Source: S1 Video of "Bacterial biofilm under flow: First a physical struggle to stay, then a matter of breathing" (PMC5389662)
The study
The authors grow biofilms of Escherichia coli TG1-F' (a K12 strain carrying the F conjugation plasmid, which promotes biofilm formation) in transparent PDMS-on-glass channels. Five channels, 1 mm wide, 30 mm long and 250 µm to 1 mm high, receive the same medium flow (1 ml/h), so the bacteria meet different shear stress. They ask how flow affects biofilm development.

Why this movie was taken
It shows the tallest channel (1 mm), which has the lowest shear stress of the set. Cells were injected and left to settle for 1 h 30 at 37°C; then flow of M63B1 glucose medium and imaging began. Single panel, bright field, 20x objective, no fluorescent marker; material in the channel attenuates the light, so grey level serves as a biomass readout. The right edge of the picture is the right edge of the channel. One frame every 5 min for about 20 h. The camera field is about 330 x 430 µm; no scale bar or clock, and the movie may be rescaled.

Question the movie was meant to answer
Where and when does biofilm develop on the channel bottom under this flow condition?

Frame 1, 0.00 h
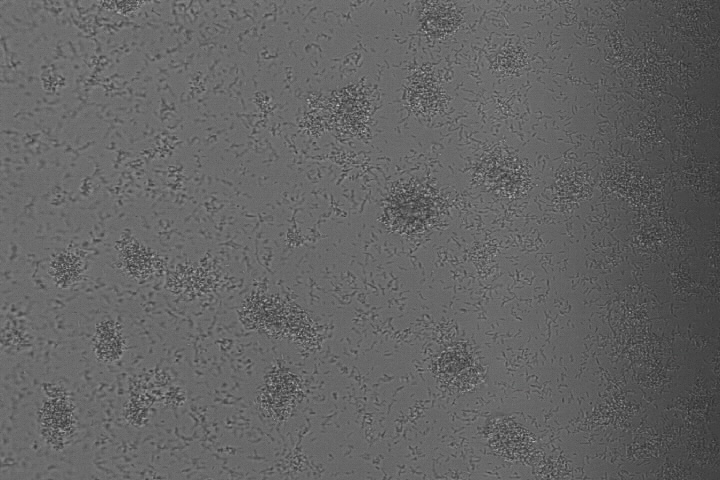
The bottom of the channel starts as a sparsely seeded surface, with *E. coli* present as scattered rods and as compact clumps separated by bare glass. The F plasmid encodes conjugative pili, which in other work link cells to each other and to surfaces and so promote biofilm. Attached cells can then divide, recruit neighbours and secrete matrix. At 1 ml/h through this cross-section, medium should cross the channel in roughly two minutes, far less than a division time, so mainly attached cells should persist. Flow brings glucose and oxygen, but also pulls on cells and carries off detached ones. The experiment asks how that balance plays out where shear is weakest.

The rods lie singly or in short chains and small groups, while the clumps hold tens to perhaps hundreds of cells. Ninety minutes allows only a few divisions, so the larger clumps probably settled as ready-made aggregates, perhaps pilus-linked, or gathered on the glass, rather than growing from single founders. The clumps attenuate light only weakly, so they are still thin, and no continuous biofilm exists. The darkening toward the side wall probably comes from wall optics, since individual rods remain visible there; biomass there must be judged against this starting level.

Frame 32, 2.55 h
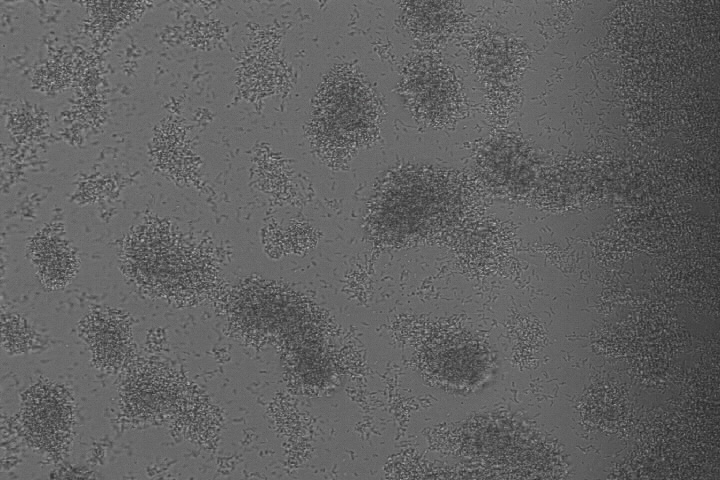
The attached *E. coli* are building up biomass while gathering into fewer, larger microcolonies. The established clumps have widened and attenuate more light, so cells are stacking as well as spreading. Neighbours have fused too: the central clump joined a smaller group beside it after about 1.3 h, and two clumps nearer the channel middle closed their gap, one apparently shifting by some 10-20 µm.

Meanwhile, new clumps have formed where rods lay scattered, and the glass between has thinned out. Division alone would fill those gaps, so rods are probably being drawn into clumps, while some detach and wash away. This supports the earlier idea that clumps can gather on the glass. F-pili, which retract in other work, could pull cells together, but bright field cannot show that.

Near the side wall, cells now form a nearly continuous layer, a real gain over the starting level. Shear is weaker toward walls and corners, which may favour retention there, though initial seeding could also contribute.

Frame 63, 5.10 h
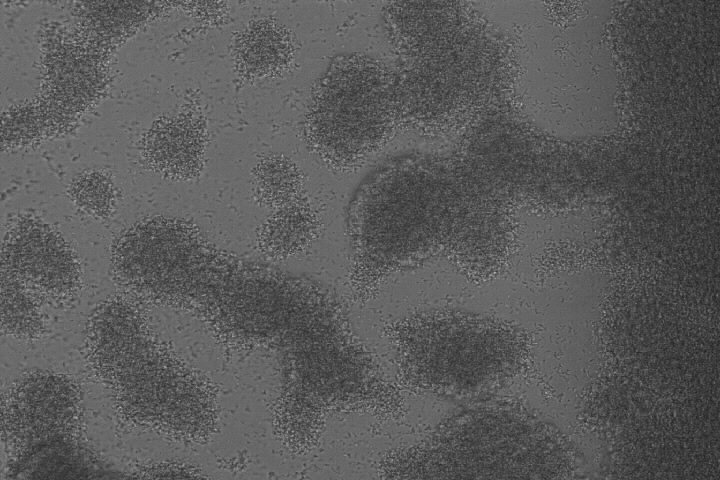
The microcolonies are now joining into a connected biofilm while growing upward. The upper pair fused between about 3.4 and 3.8 h. The central colony merged with the arm reaching from the side wall by about 4.3 h, and by 5.1 h the upper colonies had joined too, so one mass now runs from the wall layer into the channel. Toward the channel middle, separate patches have linked into an arc.

Colonies attenuate more light while their outlines widen only modestly, so much of the new biomass is probably stacking vertically. The blurred rim around the central colony since about 3.4 h suggests a dome whose edge lies above the focal plane.

Small groups have rounded up and tightened, and the glass between still holds only sparse rods. Cell-cell cohesion, perhaps through F-pili and matrix, therefore seems to outcompete spreading on glass; detachment may also help keep the gaps open. The side-wall layer has thickened and absorbed a neighbouring clump, making it the most continuous biofilm here.

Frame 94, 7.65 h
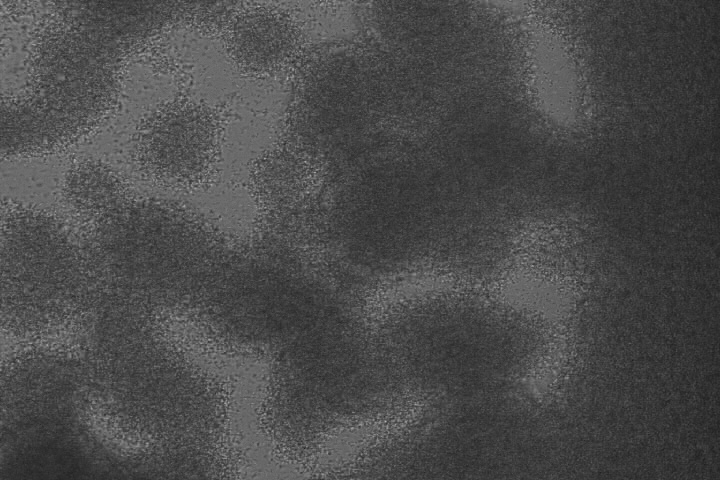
The microcolonies are closing into a branched, largely connected biofilm, now mainly by growing outward from fixed positions rather than by gathering. The isolated round colony stays in place while widening from about 40 to 50 µm, so its edge advances only 2-3 µm per hour. Its area rises about 1.7-fold, and stronger light attenuation across the colonies points to continued vertical stacking.

Contacts form wherever expanding edges meet. The lower colonies link to one another and to the wall layer by about 6.4 h; the small twin clumps then bridge the central mass and the diagonal colony between about 6.4 and 7.2 h. The central dome's rim disappears into surrounding biomass by 7.65 h.

The wall layer also extends inward, narrowing the remaining glass gaps into pockets. Sparse rods there still do not form a lawn, supporting growth from established colonies. Weak shear probably lets these new junctions persist, while flow still supplies nutrients; no large detachment is visible.

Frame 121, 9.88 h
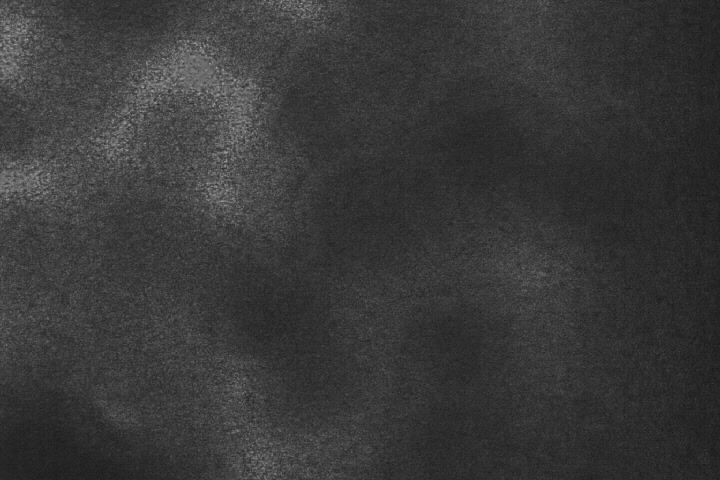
The biofilm is becoming nearly confluent, as colony edges close most of the remaining glass pockets and biomass deepens above them. Pockets near the side wall close first: the upper one is lost by about 9.5 h and the one below it fades to a faint, thinner patch. The forked gap farther inward narrows, then fills mostly after 9.1 h. Only pockets around the once-isolated round colony stay thin, and that colony now blends into its neighbours.

Gaps some 30 µm wide disappear in about two hours, so each edge advances roughly 7-9 µm per hour, about twice as fast as before; the upper colony's inner margin does so at about 9. More cells growing in thicker margins could explain this, as could colonies overhanging the glass; bright field sums biomass through the channel height, so ceiling growth may also contribute.

The larger old colonies and the mass at the lower border persist as the most attenuating cores, losing about a quarter of their light, while the round colony loses only a tenth and still spreads at about 2 µm per hour. Thickness is therefore uneven rather than a flat lawn. No patch visibly detaches, so accumulation still outweighs loss under this weak shear.

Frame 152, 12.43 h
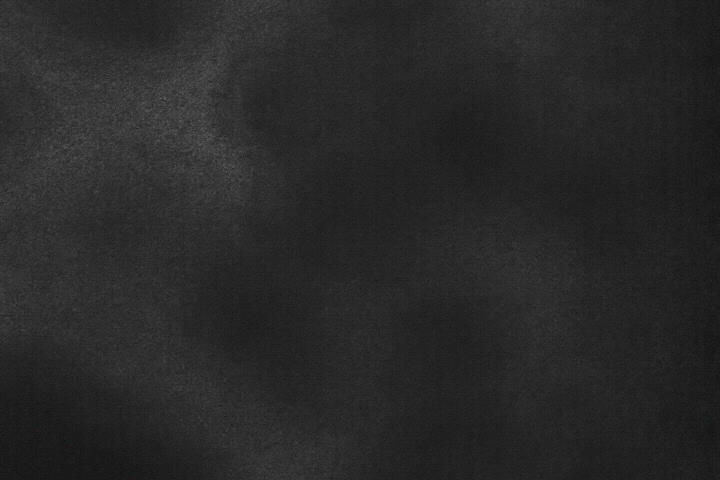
The biofilm now covers essentially the whole visible channel bottom and is mainly gaining depth. The last thin pockets, around the once-isolated round colony, fill by about 11.2-11.6 h. The cell-scale grain fades as more biomass scatters light, and the thinnest areas gain most as they fill, losing over a third of their light against about a quarter in the thick masses.

The round colony's outline dissolves and its site becomes part of the thinnest region. Light there falls throughout, so the colony does not shed cells; it gains more slowly while its surroundings fill in. Broad, soft-edged masses now dominate: the upper colony's margin advances roughly 25 µm toward the channel middle, while those at the upper and lower borders swell into view. At about 10 µm per hour, this keeps up the fast pace of the previous hours. The darkest parts of the inner masses also shift some 13 µm away from the side wall, across the channel rather than along it, while the cores nearer the wall move much less. Thick colonies probably lean or overhang toward open medium; ceiling growth or oblique lighting of tall masses could also contribute.

No patch visibly clears, so growth still outweighs loss under weak shear. Deeper cells may be running short of oxygen, but attenuation cannot show that.

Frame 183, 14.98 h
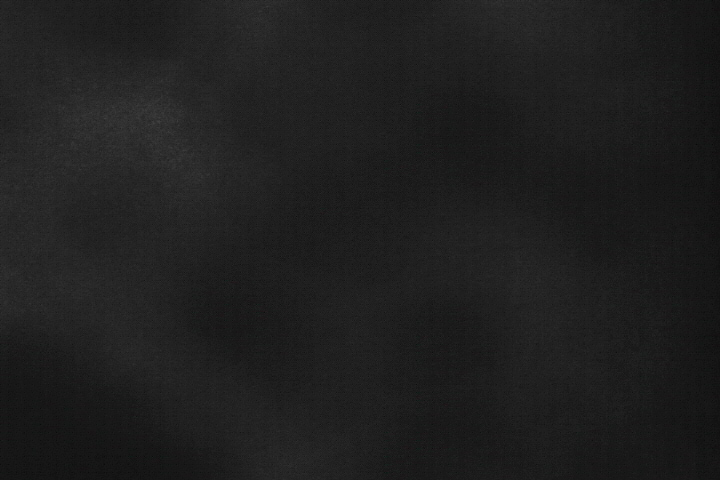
The biofilm keeps thickening over its full extent, and its thinner region is catching up only slightly with the thick masses. Light through the thinnest area, toward the channel middle, falls steadily by about a quarter, and its cell-scale grain fades as scattering biomass accumulates. This area also shrinks as the flanking masses spread over it by about 15-20 µm, or 6-8 µm per hour, slower than the last advance. Within it, the soft, denser patch where the head of the old diagonal colony joined a small neighbour persists; its contrast with the surroundings stays nearly constant, so it thickens about as fast as they do.

The masses nearer the side wall hold their positions, while the inner ones still shift several micrometres away from the wall, more slowly than before and hardly along the channel. This suggests a cohesive, anchored biofilm that leans or grows toward open medium rather than creeping downstream. The thick masses lose about a fifth of their remaining light, almost the same fraction as the thin area, so they are still gaining biomass, although scattered light makes the amount uncertain. Ceiling growth may still add to the signal. No patch clears, so under this weak shear net accumulation continues without visible sloughing.

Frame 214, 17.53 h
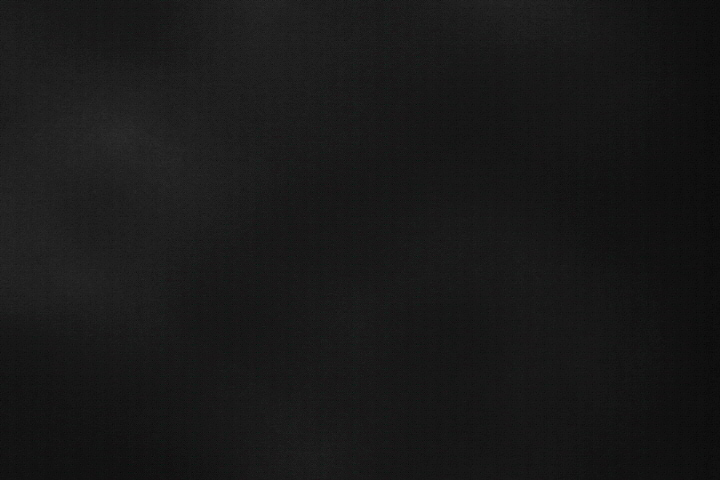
The biofilm is still gaining biomass over the covered bottom, and its thick masses are merging into one nearly continuous deep layer. The lane of thinner biofilm between the mass at the lower border and the one inward of it loses about a third of its light, and by 17.1-17.5 h most of its length is almost indistinguishable from its flanks. In the thinnest area, toward the channel middle, light keeps falling and the last cell-scale grain is lost, so more scattering cells and matrix lie in the path. The denser patch there softens but remains distinguishable.

The side-wall margin now loses light fastest, by about 30% against 15-20% elsewhere, most clearly after about 16.7 h, which fits continued retention where flow is slowest; biofilm on the vertical wall could also shade it. Among the masses, contrast fades while all of them still darken. Real levelling of thickness may contribute, but light scattered within the deep layer also blurs differences, so this does not prove equal thickness.

The change is gradual and no patch clears. Growth probably continues mainly in cells near the flowing medium, with ceiling biomass possibly adding, while any loss under this weak shear remains too small to reverse accumulation.

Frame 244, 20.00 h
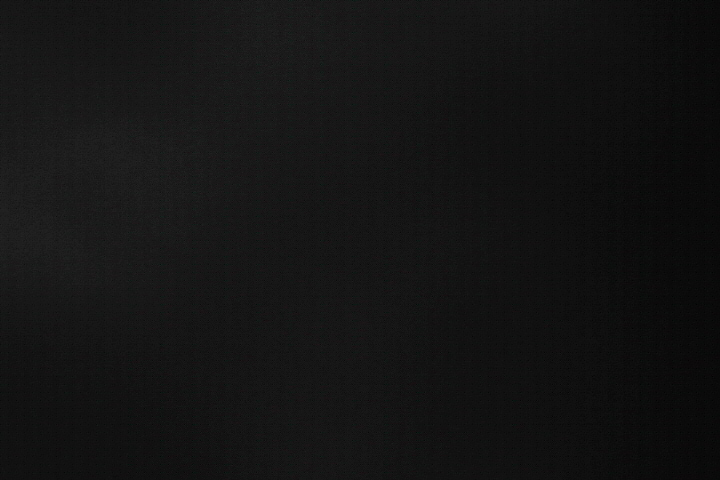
The biofilm is still accumulating at 20 h, now most clearly along the side wall. The strongly attenuating band there loses about another third of its light and spreads inward by roughly 50 µm, fastest after about 18.8 h. Because this exceeds the wall's starting shade, cells and matrix have probably built up in the slow-flow corner. Biofilm on the vertical PDMS wall could also shade the bottom beside it.

Toward the channel middle, the thinnest biofilm loses about a fifth of its light and shrinks, but stays the most transmissive area. Elsewhere the former masses and lanes are almost indistinguishable. Light still falls there, but some inner cores lose less than a tenth. The wall band goes darker still, so the readout is not fully exhausted; these cores may be approaching a growth plateau, or scattered light may hide further thickening.

Once the colonies had anchored, no patch cleared. Under this weak shear, separate colonies became a confluent bottom layer by about 11.5 h, then kept thickening without visible sloughing. Supply from the flow probably sustains growth mainly at the exposed surface, while deeper cells may be starved.

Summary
*E. coli* attached to the glass builds a biofilm by gathering, dividing, and staying anchored against a flow that replaces the medium in about two minutes. At 0 h, scattered rods and thin clumps dot the bottom. By 2.5 h, cells have gathered into fewer, denser microcolonies while the intervening glass thins out, and a nearly continuous layer forms beside the side wall. From about 3.4 to 7.2 h, neighbouring colonies fuse with each other and the wall layer, while stronger light attenuation indicates stacking. Remaining pockets shrink through 9.9 h, and the bottom is essentially covered by about 11.5 h. Thereafter biomass deepens in thick and thin areas alike, contrast between them fades, and the wall band darkens fastest from about 15 h until 20 h. After the early gathering no patch clears, so accumulation exceeds any loss. F-pili and matrix probably provide cohesion: in other work the F plasmid supports cell-cell contacts and induces curli and colanic acid (PMC5371073). Flow supplies glucose and oxygen, probably feeding mainly the exposed surface; none of these is visible here.

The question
The movie answers this largely. Biofilm develops over the whole visible bottom: earliest as a continuous layer beside the side wall (2.5-5.1 h), and elsewhere as discrete colonies that fuse into a network by about 7.6 h. The 9.88 h frame shows the last thin pockets toward the channel middle, which fill by about 11.5 h; the 14.98 and 20.00 h frames show continued accumulation without clearing. Late thickness and any plateau remain unclear because light scattered in the deep layer blurs the readout. Bright field also cannot separate bottom from ceiling or wall biomass, and only one edge region is visible. The companion movies support a role for flow: the 750 and 500 µm channels also fill their whole field by about 10-12 h, whereas in the 350 and 250 µm channels thick biofilm starts at the side wall and spreads inward, and part of the bottom is still free of it at 20 h. Height also changes flow speed, and the 250 µm channel's middle starts almost bare, so shear on attached cells and early seeding or washout cannot be fully separated.

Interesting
First, clumps gain cells while the glass between them loses rods (0-5.1 h). Pilus-mediated gathering could explain this, though detachment or local division may contribute. I am confident of the pattern, not the mechanism. Faster imaging with single-cell tracking, comparing F-bearing, F-free and pilus-mutant strains, would test it.

Second, edge advance speeds up and then slows. The upper colony's inner margin moves about 2 µm/h before 5.1 h, 4 by 7.6 h, 9-10 between 7.6 and 12.4 h, and about 8 by 15 h, while the small round colony stays near 2 until 9.9 h. Inner masses also shift their darkest parts away from the side wall. Thick colonies may overhang or lean, or ceiling growth may mimic spreading. Confidence in the speeds is good until margins blur, but moderate for the cause. Confocal stacks of a fluorescent strain would distinguish these.

Third, early differences largely persist: colonies that attenuate most at 5.1 h are mostly still the thickest at 12.4 h and, less strictly, at 20 h. The round colony, already among the weakest at 5.1 h, ends in the thinnest region although its light never recovers, so slow gain rather than cell loss explains it. Larger colonies may capture more nutrients, or simply keep a head start. Confidence is moderate, since light sums the whole channel height; colour-tagged founders and growth reporters would help.

